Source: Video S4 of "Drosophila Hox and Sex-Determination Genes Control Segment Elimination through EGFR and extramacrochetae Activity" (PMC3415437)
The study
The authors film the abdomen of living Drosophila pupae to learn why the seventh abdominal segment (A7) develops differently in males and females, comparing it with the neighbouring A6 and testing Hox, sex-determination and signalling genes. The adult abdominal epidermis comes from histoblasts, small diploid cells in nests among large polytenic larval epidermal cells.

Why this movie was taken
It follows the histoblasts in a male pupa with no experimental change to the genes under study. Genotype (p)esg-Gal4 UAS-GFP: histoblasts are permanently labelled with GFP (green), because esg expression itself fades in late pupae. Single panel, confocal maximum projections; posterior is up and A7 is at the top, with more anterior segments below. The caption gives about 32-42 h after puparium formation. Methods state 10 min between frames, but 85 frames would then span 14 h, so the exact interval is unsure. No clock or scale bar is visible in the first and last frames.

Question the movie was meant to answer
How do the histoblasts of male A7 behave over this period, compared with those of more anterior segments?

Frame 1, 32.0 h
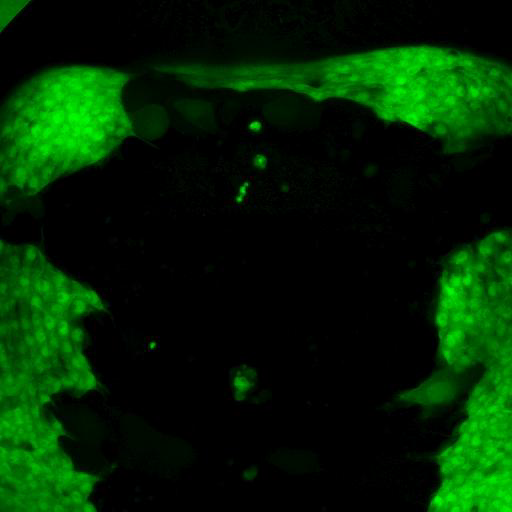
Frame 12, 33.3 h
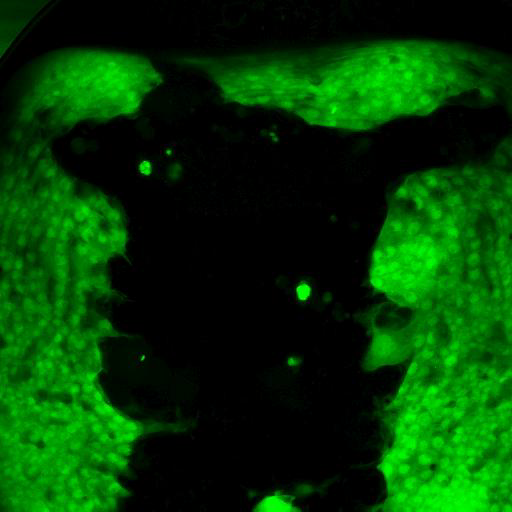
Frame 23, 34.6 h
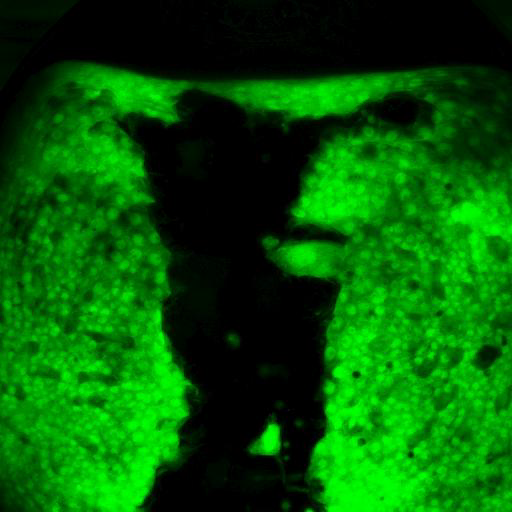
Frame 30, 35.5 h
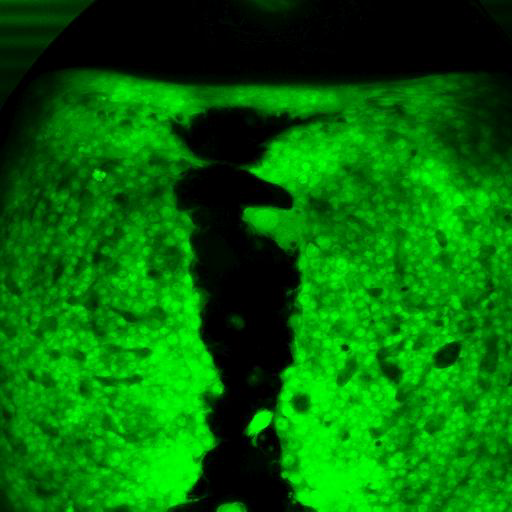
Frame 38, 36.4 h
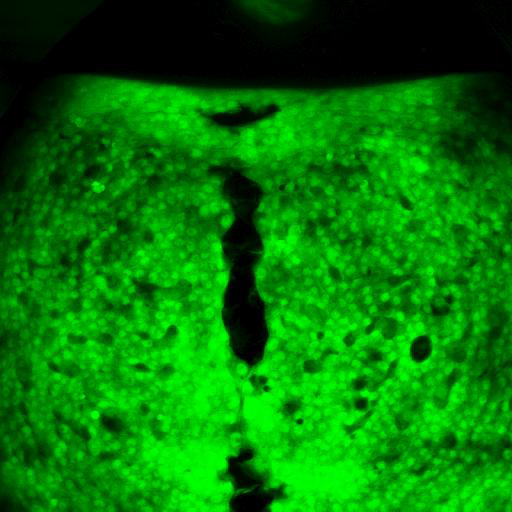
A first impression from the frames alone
A7 closes asymmetrically: one flank's strip passes the midline and joins the other side off-centre. Seen: at 32.0 h a thin A7 strip from one flank already extends beyond the apparent midline, while the opposite A7 sheet has a blunt edge and has barely advanced. The link by about 34.5 h forms on the blunt side, whereas the anterior sheets meet near the midline. Established: the male terminalia rotate 360 degrees in one direction during pupal life, in a window that should overlap these hours. Inference: the rotation could shear A7 sideways and help stretch its cells transversely. A tilted pupa or chance differences between flanks are simpler alternatives.

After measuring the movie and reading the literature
One side reaches across first, closes near midline
In one male fly pupa a thin strip of adult skin from one flank already lies across the midline and joins the other flank off-centre, but the remaining hole closes at the midline, and this movie gives no clear sign that the turning genitalia drag the skin sideways.

The cause of this asymmetry is untested: no many-male scoring, female movie, rotation mutant or earlier footage was available. What is seen is one pupa.

The adult abdomen forms when histoblast sheets spread from each flank and meet on the back. In this male, A7 does not close like a symmetrical zip. At the first frame a thin band from the image-right flank already runs along the rear rim past the apparent midline, while the image-left sheet ends bluntly. The bright link forms at frames 23-24, x about 197, roughly 54 pixels left of the midline defined by A6. The observation is confirmed.

Two details change its meaning. The right band's bright tip stays mostly near x 203-228 while the left edge advances from 133 to 183. And only the rear band is off-centre: the remaining A7 hole drifts from x 234 to 248, ending beside the A6 slit at 242-246. The asymmetry is present at the start and is later corrected.

The proposed cause was shear by rotating genitalia. Rotation, about 24 h to 36-38 h (PMC4682055), does overlap. If it dragged A7, both A7 flanks should share a sideways motion that A6 lacks. In this one pupa both segments converge, and common drift differs by -0.38 +/- 0.25 px per frame over 22 frame pairs (tracker check). That is not significant, although it leans leftward. Genitalia are out of view early, so rotation direction is unreadable here.

Other movies offer a rough test, because the Methods say capture settings make rotation look normal or inverted. Agreement is 1 of 2. S8 rotates clockwise on screen and its right sheet leads, as drag predicts. S11 rotates anticlockwise, yet its A7 gap is mostly slightly left of the A6 gap; some rows and its first frame lie to the right, so it is equivocal. S5 shows a rim fold travelling with the genitalia, so local rim deformation is possible, but its other flank is out of focus. These few pupae neither support the rotation idea nor exclude it, especially for earlier hours. PMC4682055 describes A7 as immobile during rotation.

The best reading, inferred, is chance difference between flanks or a rolled pupa, followed by ordinary closure. Off-axis genital lobes favour some roll; the central A6 closure limits how much roll can explain.

The paper prints the asymmetric stage in Fig. S2A without comment and says only that nests meet and fuse. Title and abstract searches found no paper scoring which A7 flank leads. Scoring sides with known image orientation, in normal and rotation-mutant males, would settle it.

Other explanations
1. Genital rotation drags or shears A7 (first reader). About 12%.
For: rotation runs about 24 h to 36-38 h APF (PMC4682055), overlapping the movie. S8: clockwise on screen, rim-side edge moves left, right sheet leads leftward. S5: a fold at the A7 rim travels left to right in step with the adjacent genital lobe, so local rim deformation is possible. The lean of -0.38 +/- 0.25 would fit if this pupa rotates clockwise on screen, which is unknown.
Against: no significant A7-specific shift. S11, anticlockwise, should have a rightward junction; its rim gap is mostly slightly left of the A6 gap (row 195: 263 and 269 at frames 9 and 13; row 205: 274 at frame 17, 248 at frame 21; A6 row 290: 280-288). But S11 is mixed: at frame 1 row 195 the gap centre is 289 against A6 260, and at frame 9 rows 205-225 give 289-306 against 280. It is UAS-Diap1 with labelled genitalia, so it is weak evidence. PMC4682055 describes A7 as the immobile layer flanking A8a. Rotation direction in the main movie could not be read.
2. Fixed body handedness of closure independent of rotation. About 5%. The Methods say capture settings make rotation look normal or inverted, so image side is not body side; too few pupae to test.
3. Projection or brightness artefact alone. About 8%. The strip is continuous and cellular over 20+ frames, but its exact tip depends on curvature and threshold.

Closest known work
PMC3415437 (opened by passage, figures viewed): the same pupa; the asymmetry is visible in Fig. S2A but not described or measured.
PMC4682055 (opened by passage): nearest mechanism paper. Male genitalia rotate 360 degrees clockwise, about 24 h to 36-38 h APF, by A8a cell intercalation; A8 is attached to A7, and A7 is treated as immobile. The passages read do not score A7 midline closure.
PMC3314956 (abstract opening only): larval cell migration is needed for normal closure of the abdominal epidermis.
Left as new: only the measured off-centre rear link, later corrected, in one pupa. Searches 27, 28, 34, 36, 38 found no paper scoring the leading A7 flank; the search covers titles and abstracts only.

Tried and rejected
- Dense optical flow returned no output; replaced by template matching.
- Rotation direction in the main movie: lobe centre only shifts 276 to 269 to 275 while descending; undecided.
- S9: gap centre 0.37-0.41 of the width in 5 of 7 sampled frames; 2 frames gave 0.84-0.86 because a dim flank was picked as the gap. Possibly the same pupa, so not independent.
- S2: earlier stage, histoblast fronts obscured. S5: right flank out of focus; not scorable.
- S8 polar tracking has outliers (-8, -6); clockwise rests on most early steps plus visual reading. Its leading side was judged by eye; the larval-cell patch centroid stayed at 200-214, left of the A7 extent midpoint (241 falling to 221, row 160).

